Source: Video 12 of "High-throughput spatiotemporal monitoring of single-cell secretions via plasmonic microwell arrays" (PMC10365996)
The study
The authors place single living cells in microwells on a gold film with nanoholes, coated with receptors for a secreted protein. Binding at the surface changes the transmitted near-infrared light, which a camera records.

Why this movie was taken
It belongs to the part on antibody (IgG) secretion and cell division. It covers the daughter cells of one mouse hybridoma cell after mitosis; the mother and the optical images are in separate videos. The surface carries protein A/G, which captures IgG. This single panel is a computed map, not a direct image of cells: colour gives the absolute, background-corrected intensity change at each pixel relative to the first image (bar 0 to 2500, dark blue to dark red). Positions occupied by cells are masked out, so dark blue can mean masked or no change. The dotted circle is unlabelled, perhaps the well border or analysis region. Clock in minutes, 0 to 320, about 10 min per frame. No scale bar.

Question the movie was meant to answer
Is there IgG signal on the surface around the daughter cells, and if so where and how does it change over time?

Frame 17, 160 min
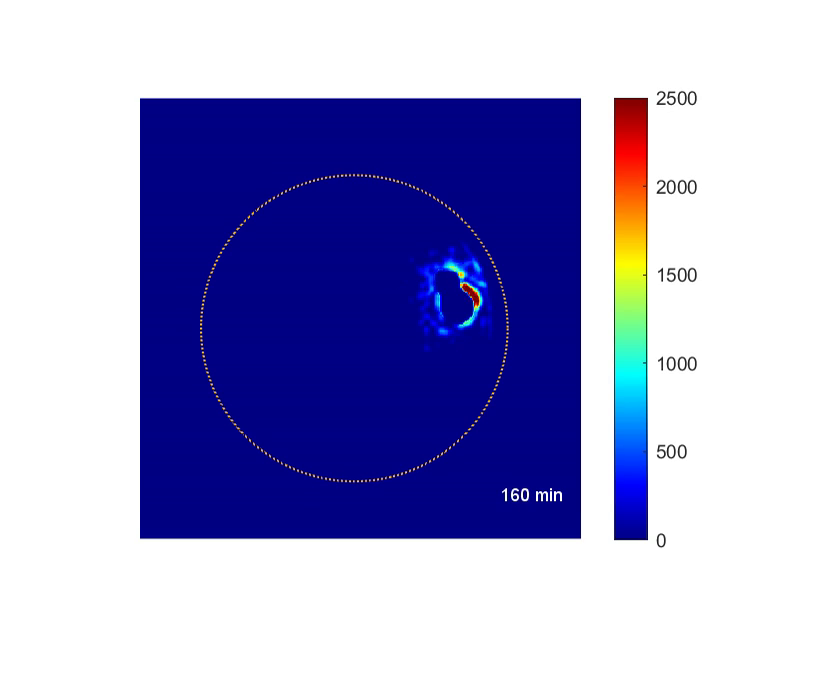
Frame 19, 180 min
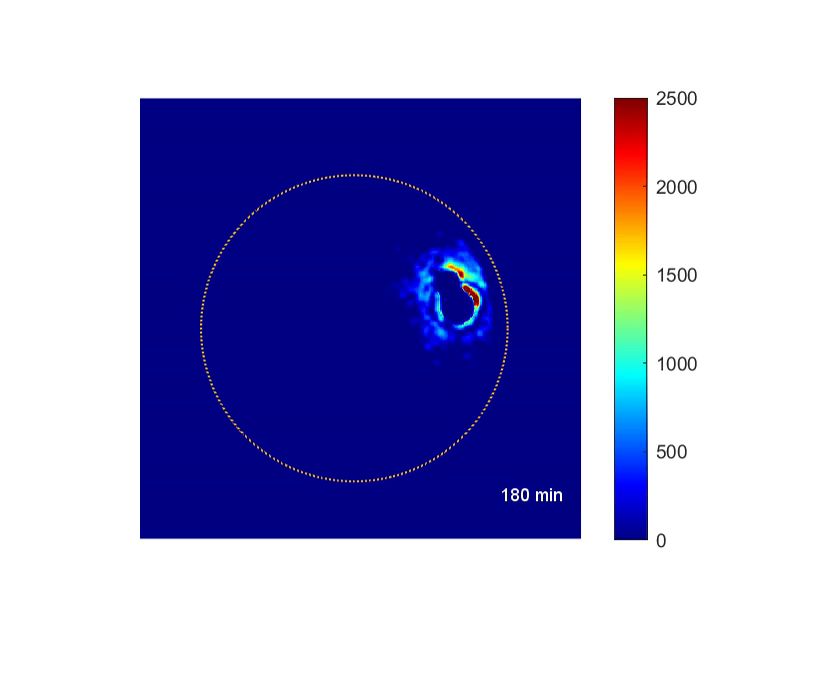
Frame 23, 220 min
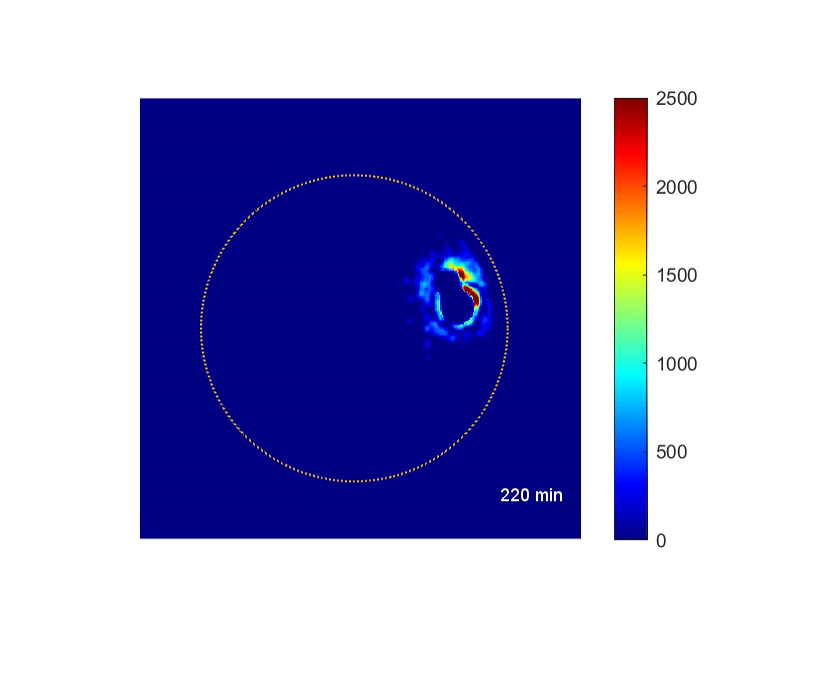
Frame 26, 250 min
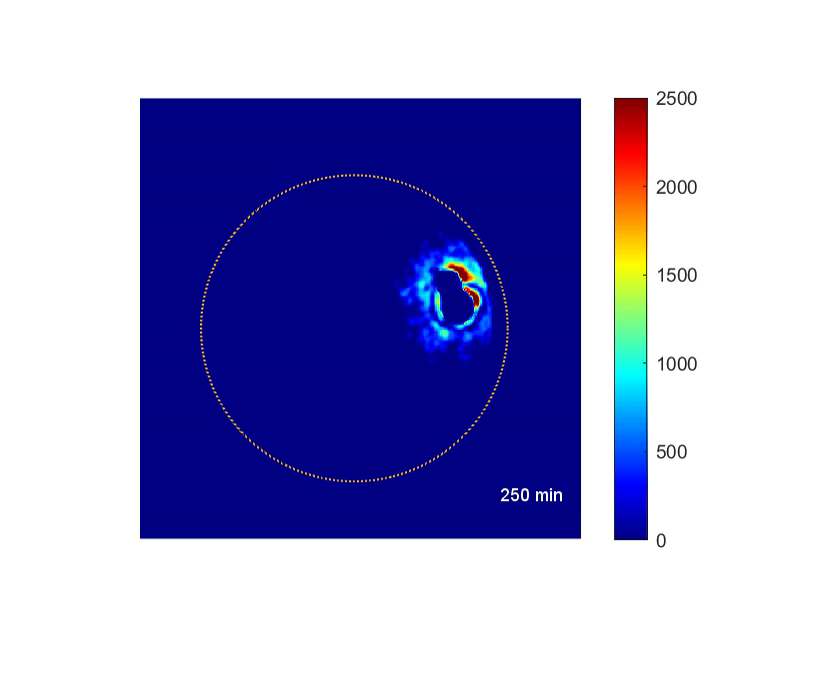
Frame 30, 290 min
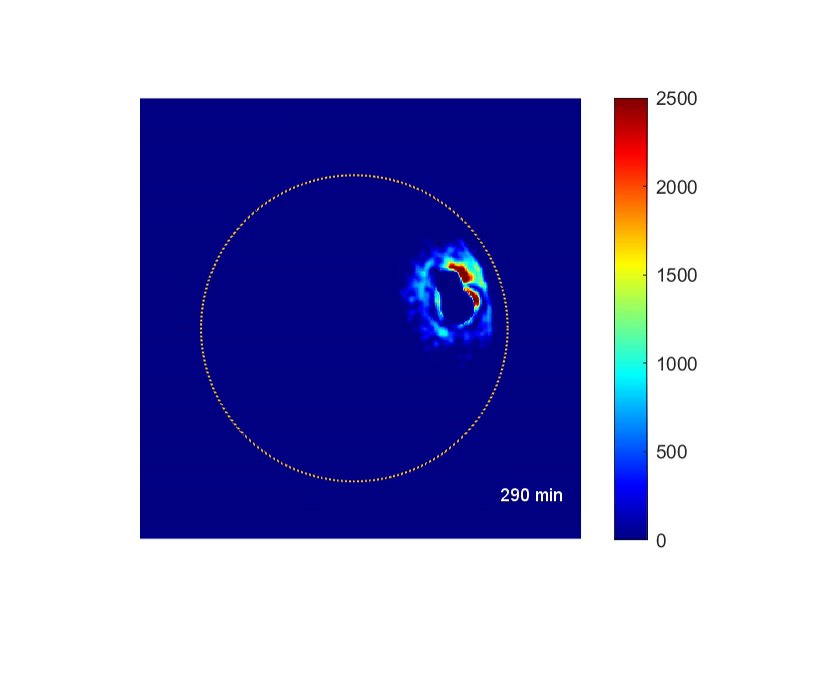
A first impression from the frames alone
IgG-like deposit is strongly one-sided and centred on the smaller daughter's notch side. Frames: the crescent's end beside the notch brightens from about 150 min and clips from 190 min. The clipped zone lengthens along the margin by 250 min and thickens outward by 320 min, grading without a gap into a filled patch. Other sides of the pair carry only a patchy ring at a fraction of this level. The companion optical video (earlier notes) shows slow dimming there. Knowledge: protein A/G captures IgG close to its source, and secretory cells can direct exocytosis to one side. Inference: the smaller daughter may release toward the sister contact or the wall, or the corner may retain IgG. Simple wall trapping should also favour the narrow strip between the larger daughter and the wall, but that strip stays dimmer. The innermost part may include cell-edge movement.

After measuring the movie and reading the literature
One-sided antibody signal is partly cell-edge artefact
In one pair of sister antibody-making cells, the brightest map patches mix changes of opposite sign that the absolute-value map hides: one of the two is not antibody-like, the other overlaps a creeping cell edge, and away from the edges the halo is less than twice as strong toward the wall, which uniform release near a wall could also give.

First, what could not be tested: raw signed images and a no-receptor or secretion-blocked run of this pair were unavailable, and polarized release was not modelled. All claims concern one pair.

Two sister hybridoma cells lie beside a microwell wall on an IgG-capturing surface. A red zone grows where the smaller sister faces the wall and its sibling. Is antibody released preferentially there?

The zone is in the pixels: it begins to clip at 180-190 min and reaches 118 clipped pixels at 320 min. But it is one of two. The first to clip, from about 120 min, is on the larger sister and later shrinks.

The map shows absolute change, so brightening and dimming look alike. In the optical video the halo dims on nearly all sides. The larger sister's crescent brightens, with or without the drawn outline and in 9 of 9 registration offsets. So 1 of 2 hot lobes is not IgG-like. An edge retreating from the wall is the inferred cause; its interior shifts about 0.3 pixel that way.

The smaller sister's lobe dims, and its cell also moves: about half a pixel toward the wall while dust stays still, with the edge advancing 2.5-4 pixels at 15-25 degrees. At 35-45 degrees the advance is only about 0.6 pixel once the outline is removed, and 10-20 levels of dimming remain unexplained by a shift. My earlier, better-looking shift fit included the drawn outline. How this lobe divides between edge and deposit is unsettled.

Away from edges, the wall/notch sector dims 1.6-1.8 times the median. A random-walk model with uniform release from both sisters gives 1.45-1.9 times near the pair and 1.7-2.5 farther out. The same model fails elsewhere: it predicts excess between the larger sister and the wall (1.24-1.66, observed 0.32) and at 60-90 degrees farther out (1.3-1.8, observed 0.87). Brightening contaminates the first strip, so the reader's point about it stands untested.

In the second pair the peak is again around the smaller sister (2 of 2 pairs) but on its far side, so notch/wall placement repeats in 0 of 1. Its hot pixels all dim, so the reversed sign also repeats in 0 of 1. The quiet mother beside the same wall gives only faint arcs.

Figure 4a prints both lobes; the text says both daughters secrete and does not discuss side. It does describe C-shaped single-cell patterns.

Verdict: an asymmetric halo is real but modest, part of the bright signal is an edge artefact, and directional release is not supported, though not excluded.

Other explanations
1. Directional release by the smaller daughter toward notch or wall, about 12%. For: dimming of roughly 10-20 grey levels remains several px beyond its margin after outline removal and shift correction; the larger daughter's wall strip is dimmer than uniform release predicts. Against: edge displacement in the same place; outer 30-60 deg excess matched by uniform release; second pair peaks elsewhere (0 of 1). Not simulated.
2. The smaller daughter is the main secretor, not directional, about 10%. For: both pairs (2 of 2) peak around the smaller sister; it predicts 1.55-2.13x at 30-60 deg, 5-9 px, and a dim 330 deg strip (0.35-0.53x). Against: it predicts 0.2-0.5x at 210-240 deg (observed 1.02x) and 0.21-0.25x at 240-270 deg (observed 1.20x), and 1.03-1.26x at 0 deg (observed 0.32x). Intermediate ratios were not run.
3. Drift, refocus or repeated frames, about 4%: dust and background stable to about 0.1 px, far-field noise about 1 grey level.
4. Uneven protein A/G, about 4%: the supplement reports uniform saturation, 11,562 +/- 420 a.u., on other areas, not in this well. The 2,500 clip is about 22% of that, so clipping is a display limit.

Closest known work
PMC10365996 (opened; the source and nearest paper): same data. Same: one-sided, C-shaped maps around single secreting cells. Left over here: the notch/wall-side lobes of this pair and their opposite signs, which is a caution about the map and not new biology. No other paper was opened. Search results only: PMC6310807 (photonic-crystal mapping of thrombopoietin release from HepG2 cells; opening refused as calls ran out), PMC10384685 (plasmonic chip for single-cell IL-6 secretion), PMC8416073 (unequal antigen/BLIMP1 inheritance in dividing B cells; no secretion map in the opening). Five searches listed no paper on directional IgG release between hybridoma sisters; two more were refused, so absence is weak evidence.

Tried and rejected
Whole-pair drift: dust shift <=0.1 px. All motion: rejected, residual dimming lies outside the edge. All deposit: rejected, the larger daughter's crescent has the opposite sign. Smaller-daughter-only release: misses the larger daughter's far-side halo. My first edge profiles included the drawn outline and overstated the fit of a pure shift; a check repeats them without it, and is noisier. The mother map's decoded total was not used, as its thick dotted circle contaminates the sum. Outline areas were unreliable when the outline did not close, and this may make the union mask imperfect. Map-video registration is approximate (r 0.65-0.70). The model uses two ideal spheres, left up to about 39% of walkers unfinished at low capture, and assumed wall radii of 90 and 100 um. The optical video is 8-bit and compressed.

